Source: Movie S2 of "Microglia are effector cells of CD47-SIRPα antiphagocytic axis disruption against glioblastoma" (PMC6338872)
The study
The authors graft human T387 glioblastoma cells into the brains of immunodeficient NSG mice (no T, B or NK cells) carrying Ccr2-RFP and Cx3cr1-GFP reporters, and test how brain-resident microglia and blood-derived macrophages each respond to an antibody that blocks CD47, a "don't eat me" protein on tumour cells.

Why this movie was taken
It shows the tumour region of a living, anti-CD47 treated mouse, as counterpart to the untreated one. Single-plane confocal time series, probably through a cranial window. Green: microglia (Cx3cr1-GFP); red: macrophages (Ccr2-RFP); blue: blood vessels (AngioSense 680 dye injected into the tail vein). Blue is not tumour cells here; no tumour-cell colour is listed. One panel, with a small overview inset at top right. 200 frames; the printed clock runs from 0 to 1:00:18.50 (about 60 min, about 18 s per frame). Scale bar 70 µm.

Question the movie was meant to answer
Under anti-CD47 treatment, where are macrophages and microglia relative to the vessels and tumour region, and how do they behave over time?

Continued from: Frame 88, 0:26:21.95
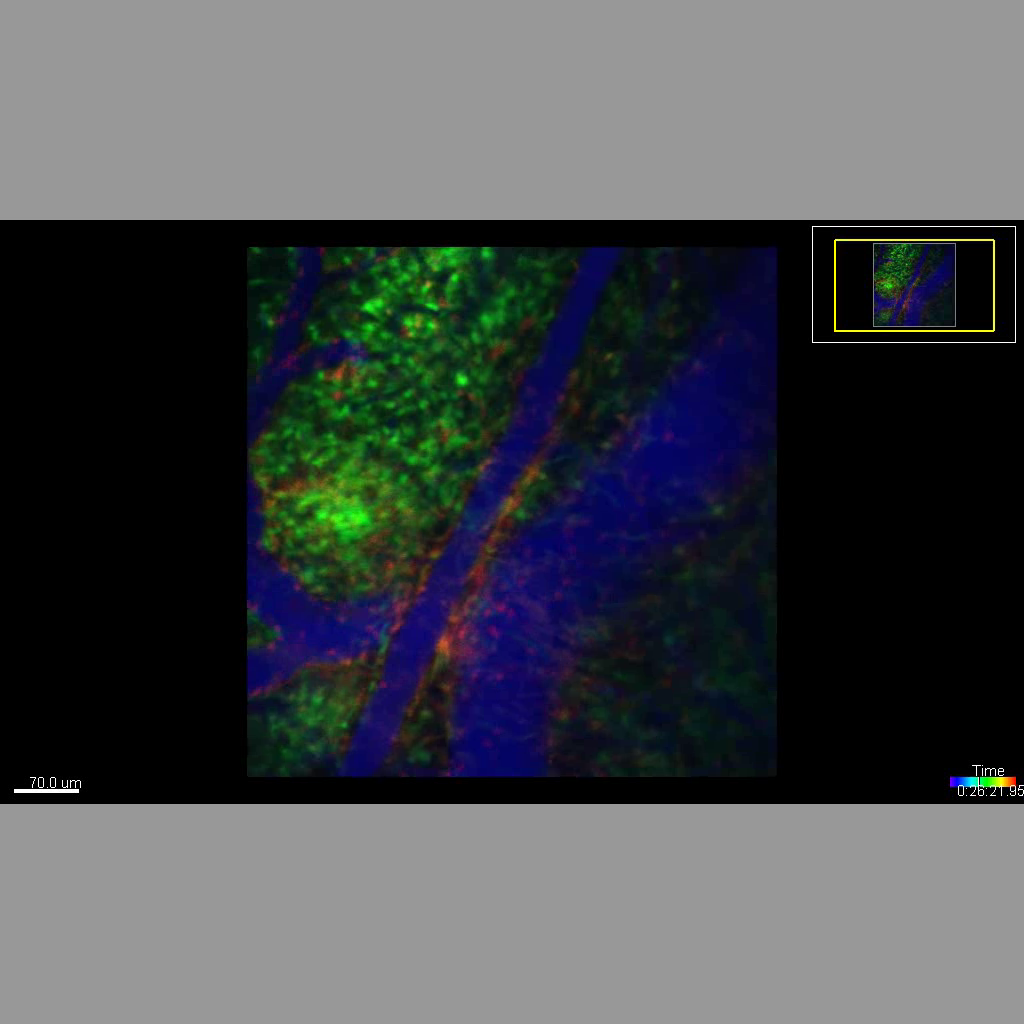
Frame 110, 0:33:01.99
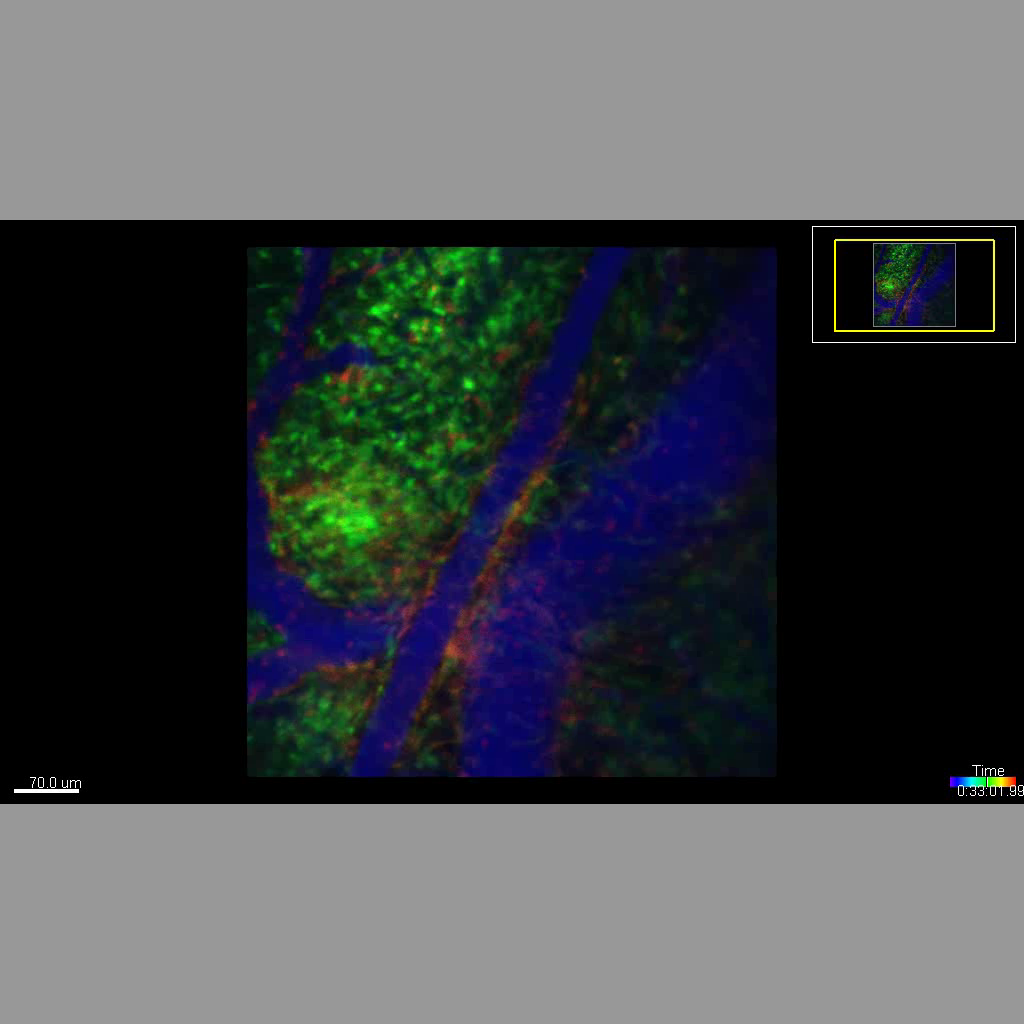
The tissue completes most of its slow return, and the phagocytes anchored in it keep their places relative to one another. Microglia, the dense Cx3cr1-GFP cluster, the cuff and all the vessels drift together by about 9 µm away from the narrow-vessel side, ever more slowly, ending within about 2 µm of where they were before the jolt. Equal motion of every structure supports viscoelastic recovery or slow drift of the brain rather than migration.

The Ccr2-RFP group by the small upper branch has held throughout the 33 minutes so far, strengthening the case for resident macrophages or firmly held monocytes. The cuff also persists.

In the broad vessel, Ccr2-RFP spots still gather beside the cuff, and in the second half more appear along the opposite wall. The upper arm's lumen, by contrast, holds fewer, while Ccr2-RFP cells at its tissue border look clearer. Moving spots still creep along the vessels at about 5 µm per minute. A slight focus change could reveal wall cells already there. No crossing is visible, and the Cx3cr1-GFP cluster neither spreads nor visibly gains Ccr2-RFP cells, so any recruitment must be slower than these minutes or outside this plane.

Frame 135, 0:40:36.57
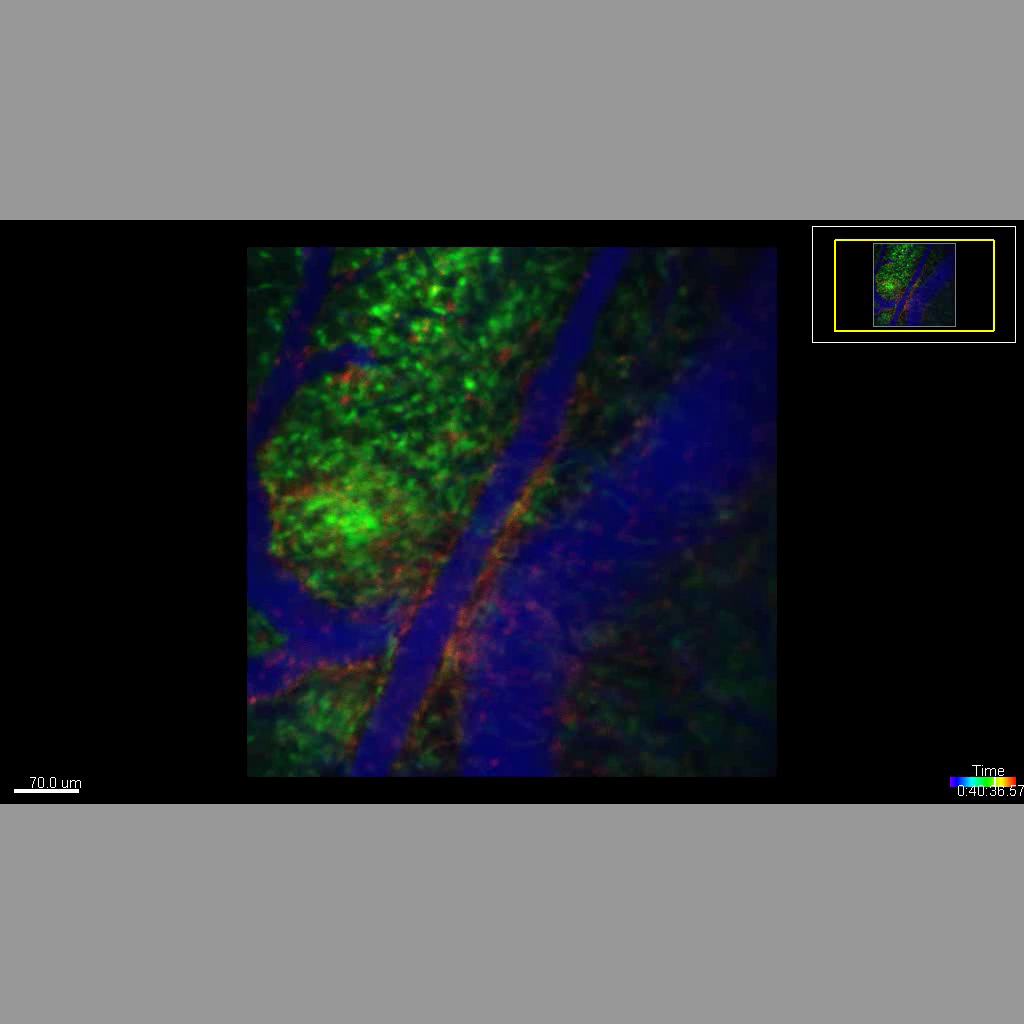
The monocyte-bearing vessels rearrange again while the phagocytes in tissue hold position. In the broad vessel, Ccr2-RFP spots thin out gradually in the lower lumen and stay scarce in the upper arm, leaving most beside the cuff and along part of the opposite wall, where their number fluctuates. Those that move continue to creep along the vessel at about 5 µm per minute. The cuff's brightest patch also fades slightly late in the interval, as the upper straight vessel begins to look narrower and dimmer; as before the first jolt, a small change of plane is likelier than constriction or macrophages leaving.

Along the lower branch, by contrast, Ccr2-RFP spots still line the edge and stand out more clearly by the end, as expected of monocytes held on venular endothelium or lodged just outside it. The group by the small upper branch has kept its place since the start, so flowing cells are effectively excluded. The Cx3cr1-GFP cluster neither spreads nor disperses, and no cell visibly crosses a wall: local retention at vessels continues without visible entry into tissue.

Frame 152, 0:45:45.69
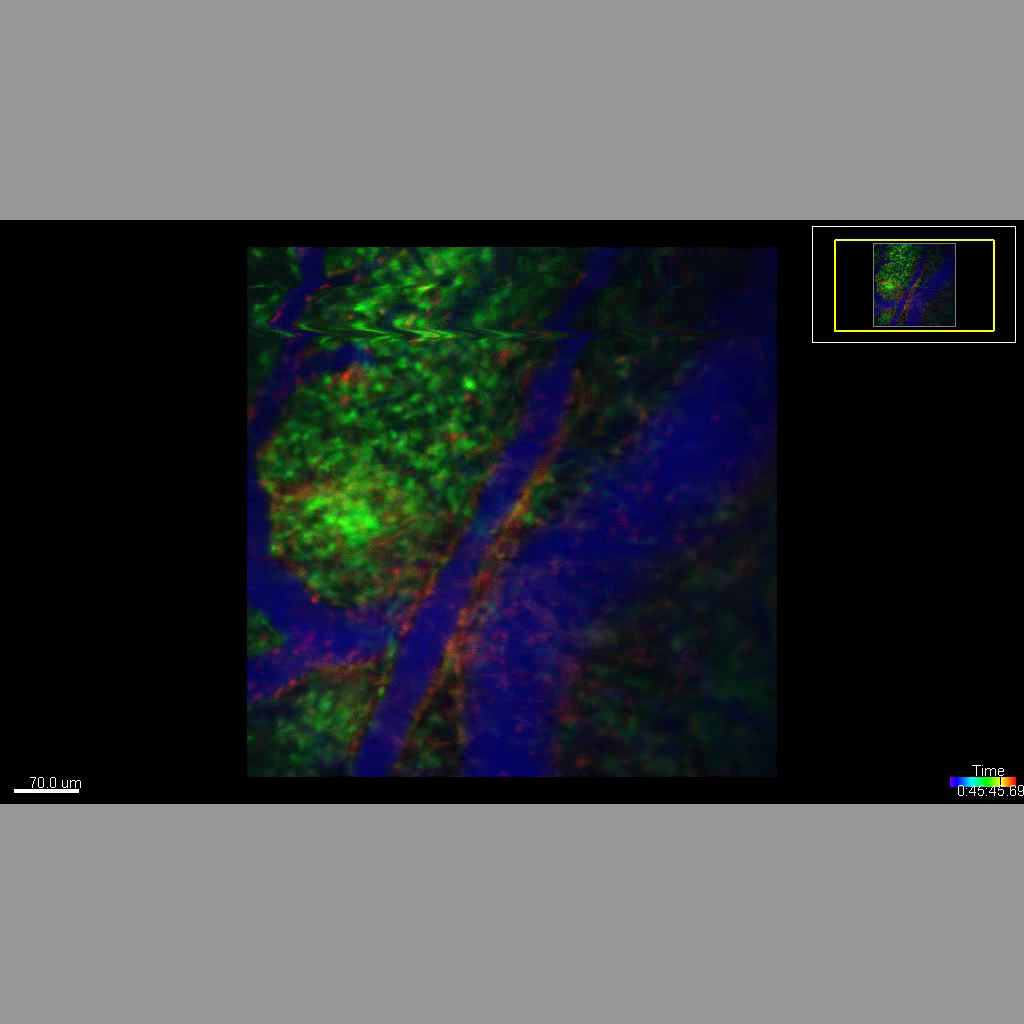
Monocytes now occupy more of the branch below the dense cluster. Ccr2-RFP spots, which lined mainly its far edge, become more numerous within the lumen over the second half of the interval while the edge row persists, and the narrow vessel, whose spots creep toward this branch, also shows more. This suggests more cells slowed or crawling on venular endothelium. However, the upper straight vessel appears to narrow again, from about 32 to 24 µm, so a drifting plane may be exposing cells on another part of the wall. Spots also keep creeping and rearranging in the lower broad vessel beside the cuff, with little lasting gain.

The phagocytes in tissue stay anchored: the group by the small upper branch has held for the whole 45 minutes, and neither the cuff nor the dense Cx3cr1-GFP cluster changes clearly. No cell visibly crosses a wall.

In the last scan the brain jolts again. Microglia and vessels in the uppermost tissue shift together by roughly 15 to 20 µm toward the narrow-vessel side, while those below keep their places. As before, this is passive motion; the streaked microglia and kinked vessels are scan distortion, not a cell or vascular response.

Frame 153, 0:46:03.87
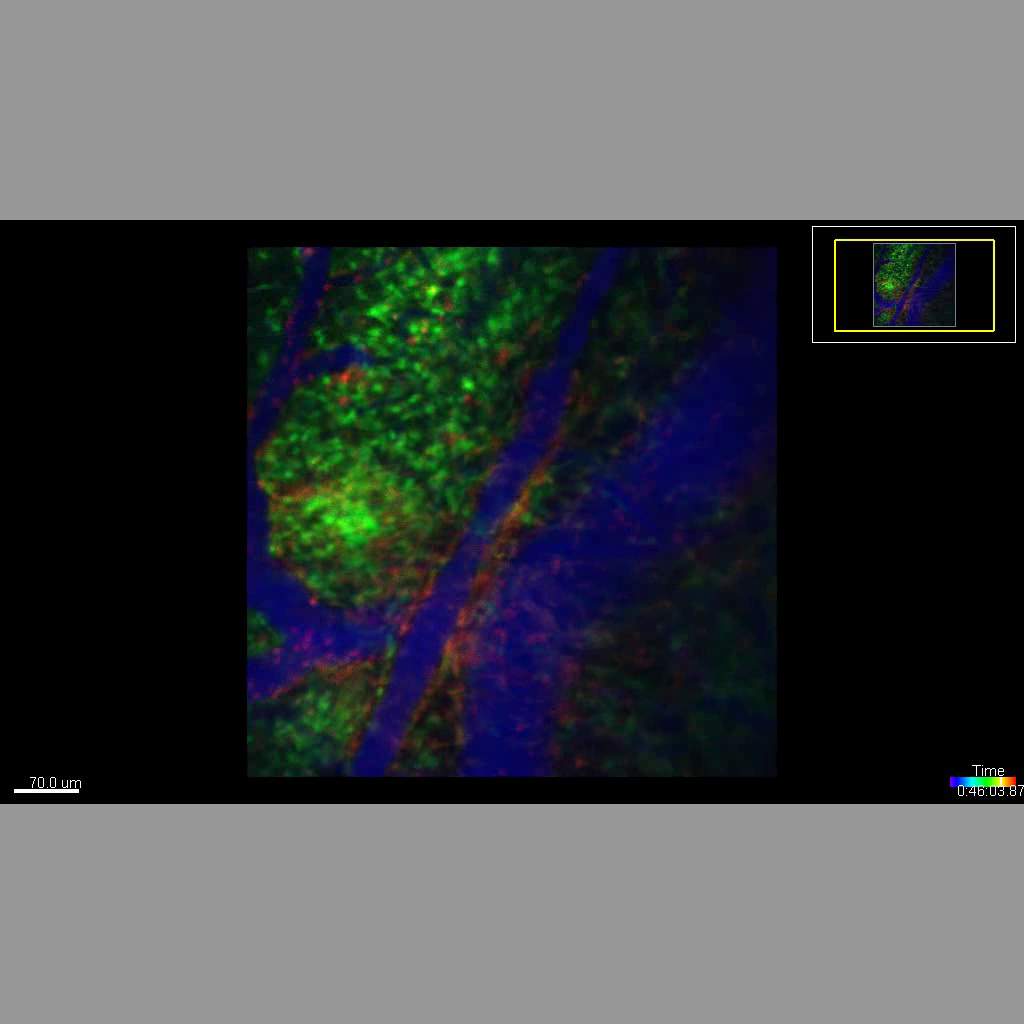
The brain returned almost at once from its second jolt, so this was a brief movement rather than a lasting shift. Microglia, the narrow vessel and the straight vessel in the uppermost tissue move together by roughly 13 to 19 µm, away from the narrow-vessel side, and the straight vessel is continuous again. The tissue below hardly moves. The first jolt left the whole region displaced and drifting back for minutes; this one was probably a short twitch that did not reposition the brain.

Ccr2-RFP spots now visible among the upper microglia and along the narrow vessel's wall lie where distortion had blurred the last scan, so they need not be new arrivals. A spot at the wall just beneath the dense cluster and the group by the small upper branch keep their places through the movement, as expected of anchored cells. The lower branch still holds numerous spots, some rearranged. The cuff and dense Cx3cr1-GFP cluster are unchanged, and no cell visibly crosses a wall.

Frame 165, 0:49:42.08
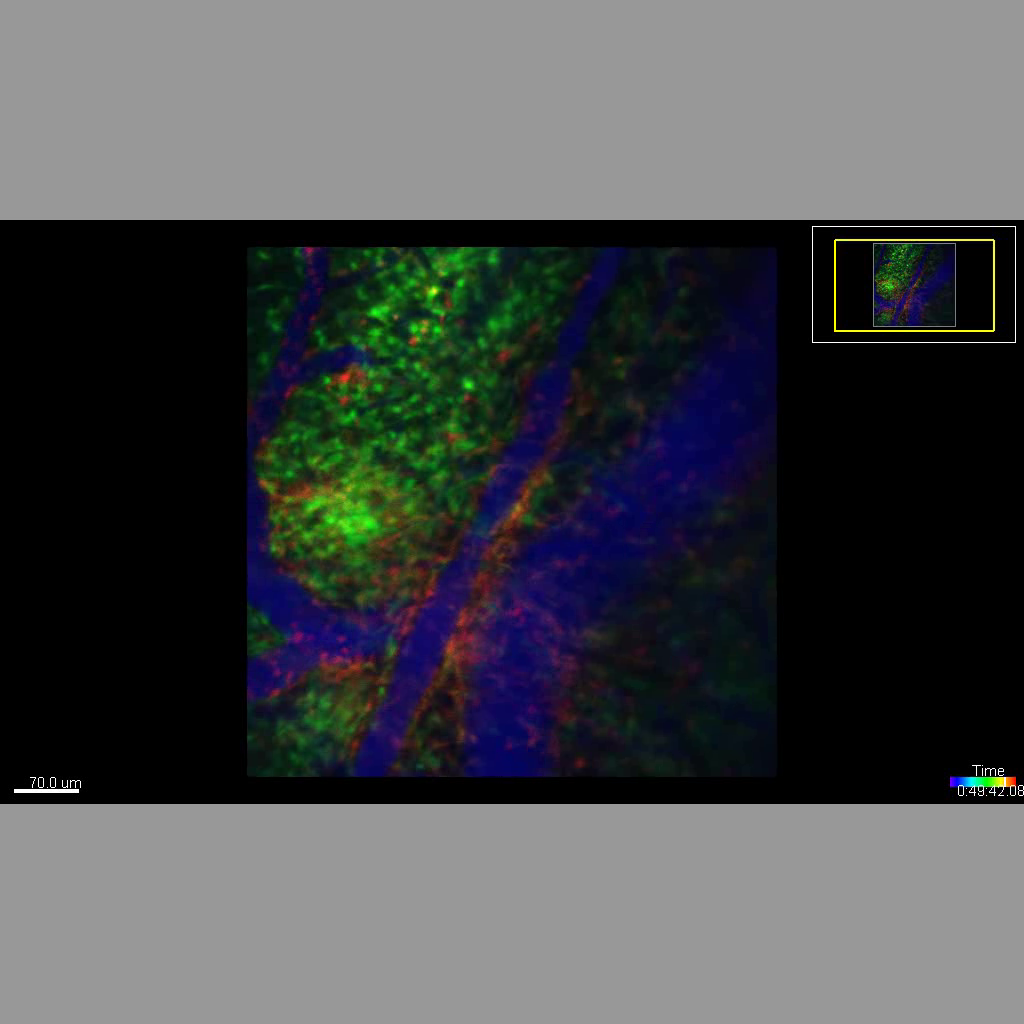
The lower branch keeps holding monocytes, and more Ccr2-RFP signal now lies along its far wall near the straight vessel. This row strengthens and then persists, while spots within the lumen reach the highest number so far but rearrange, about half being found again after two scans. This suits monocytes settling onto venular endothelium while others creep past. Parts of the row also overlap Cx3cr1-GFP, so some cells may be perivascular macrophages or lie against microglia just outside the wall. The narrow vessel also shows more spots. The upper straight vessel stays at its narrowest, about 24 µm, however, and the group by the small upper branch brightens slightly, so a focus change probably contributes to the apparent gain.

In the broad vessel, spots still gather beside the cuff and shift between scans, with no clear net gain, and its upper arm is nearly empty.

With no further jolt, the microglial field and dense cluster keep their layout, and the upper-branch group has now held for about 50 minutes. No cell visibly crosses a wall, so retention at vessels still outlasts any entry we can detect.

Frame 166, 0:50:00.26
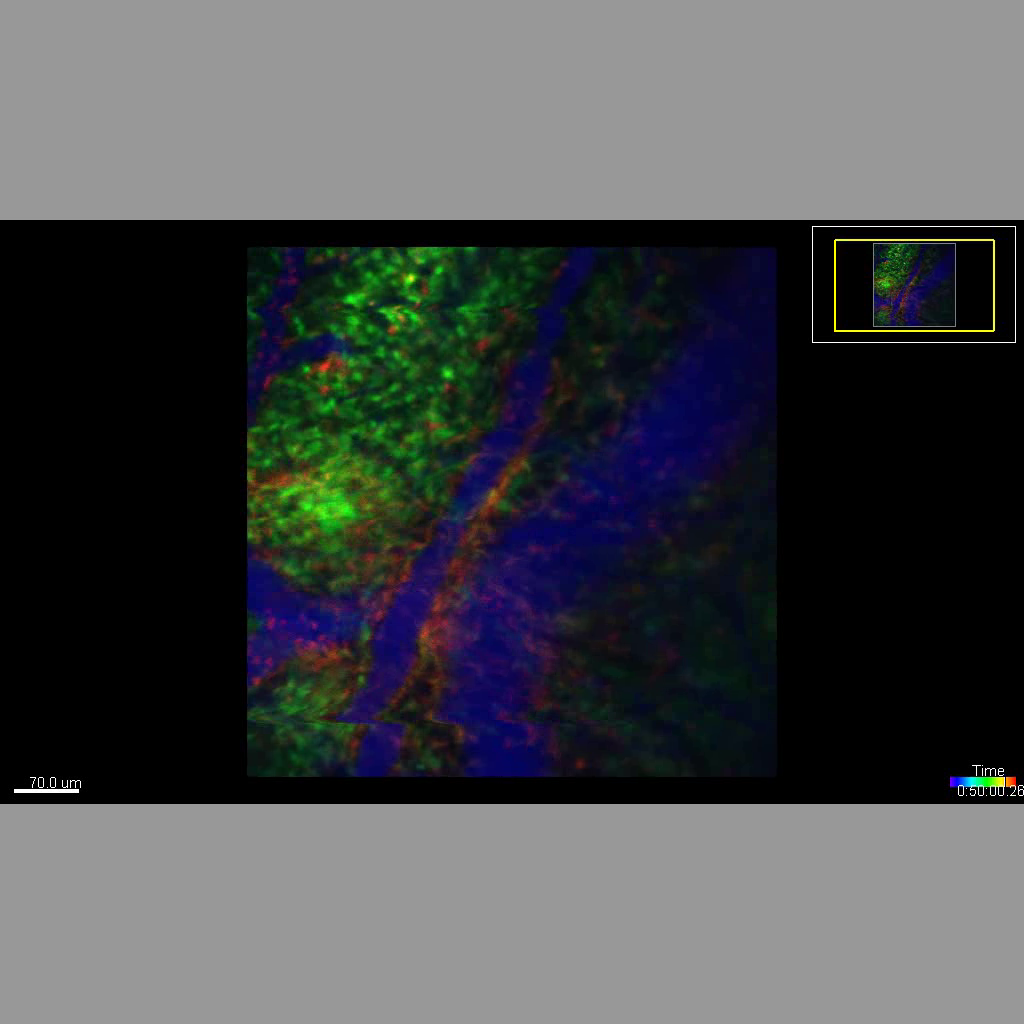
The brain jolts a third time, carrying the phagocytes and vessels with it. Microglia, the dense Cx3cr1-GFP cluster, the cuff and all vessels above a sharp break near the lower edge move together by roughly 25 to 35 µm toward the narrow-vessel side, while the strip below stays put. This is a larger displacement than either earlier jolt, again probably the animal moving. The offset straight vessel at the break and the ragged microglia higher up are scan distortion, and calibre does not clearly change.

The jolt again tests attachment. The group by the small upper branch stays among the same Cx3cr1-GFP neighbours, and the cuff travels with the straight vessel. In the lower branch, the far-wall Ccr2-RFP row persists, and several lumen spots nearly match once the shared shift is removed, consistent with monocytes held on endothelium for at least one scan. Part of the narrow vessel's wall beside the cluster has left the field, so its missing spots do not mean detachment. No cell visibly crosses a wall.

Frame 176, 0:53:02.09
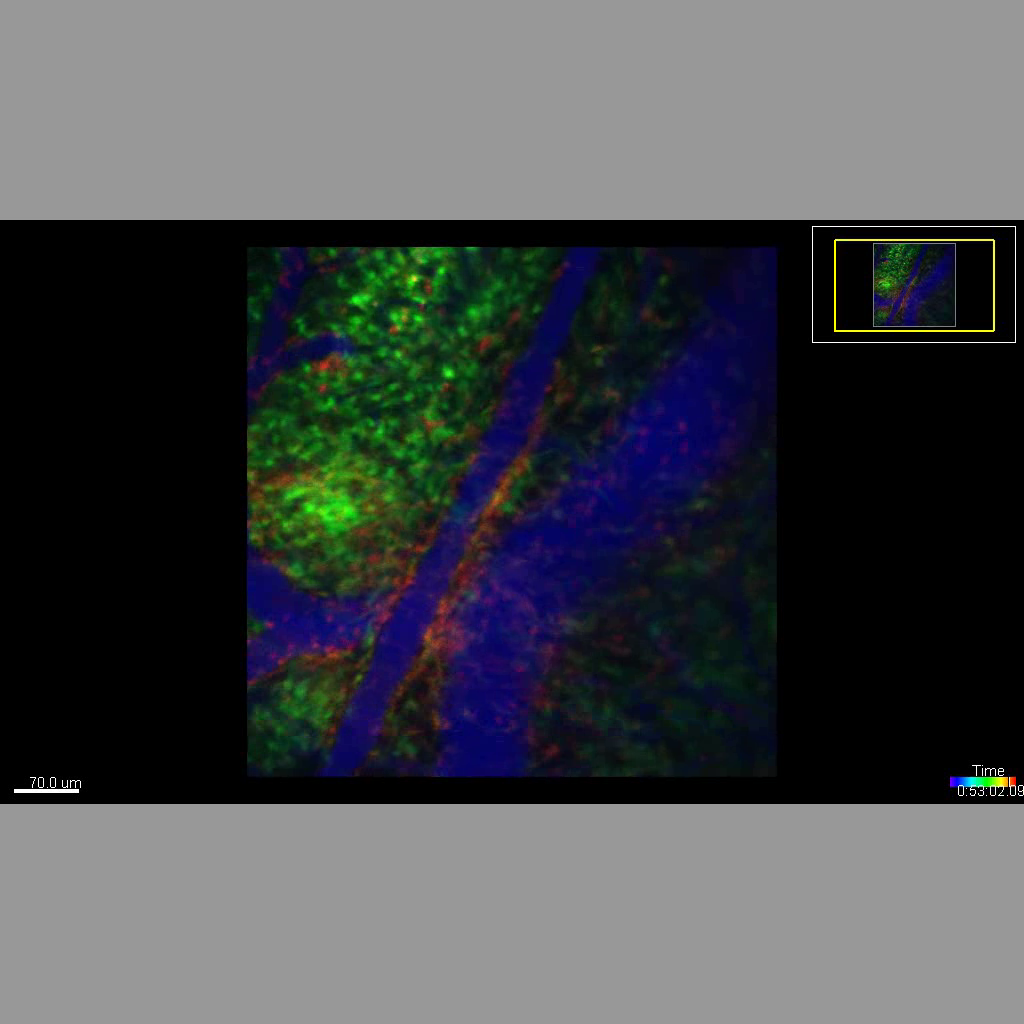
The brain stays displaced for the three minutes after its third jolt, but it does not lie still. The lower strip follows by nearly 30 µm within one scan and the straight vessel is continuous again. About halfway through, a twitch kinks the tissue at the lower branch and leaves the dense Cx3cr1-GFP cluster, the cuff and the upper-branch group some 8 µm farther out; another small twitch kinks the lower straight vessel late on, and the field then eases back to about its position just after the jolt. Cells and vessels move together throughout, so none of this is migration.

Monocytes meanwhile occupy the broad vessel differently. Discrete Ccr2-RFP spots appear in its upper arm from about mid-interval and remain common there, still creeping outward along it, while the lower part keeps a group beside the cuff. More cells may have arrived and slowed, but the second displacement may also have brought a different depth into focus.

The lower branch remains at its fullest. Its far-wall row persists as a thin line hugging the wall, as expected of adherent or perivascular cells, while its lumen spots still rearrange. No cell visibly crosses a wall.

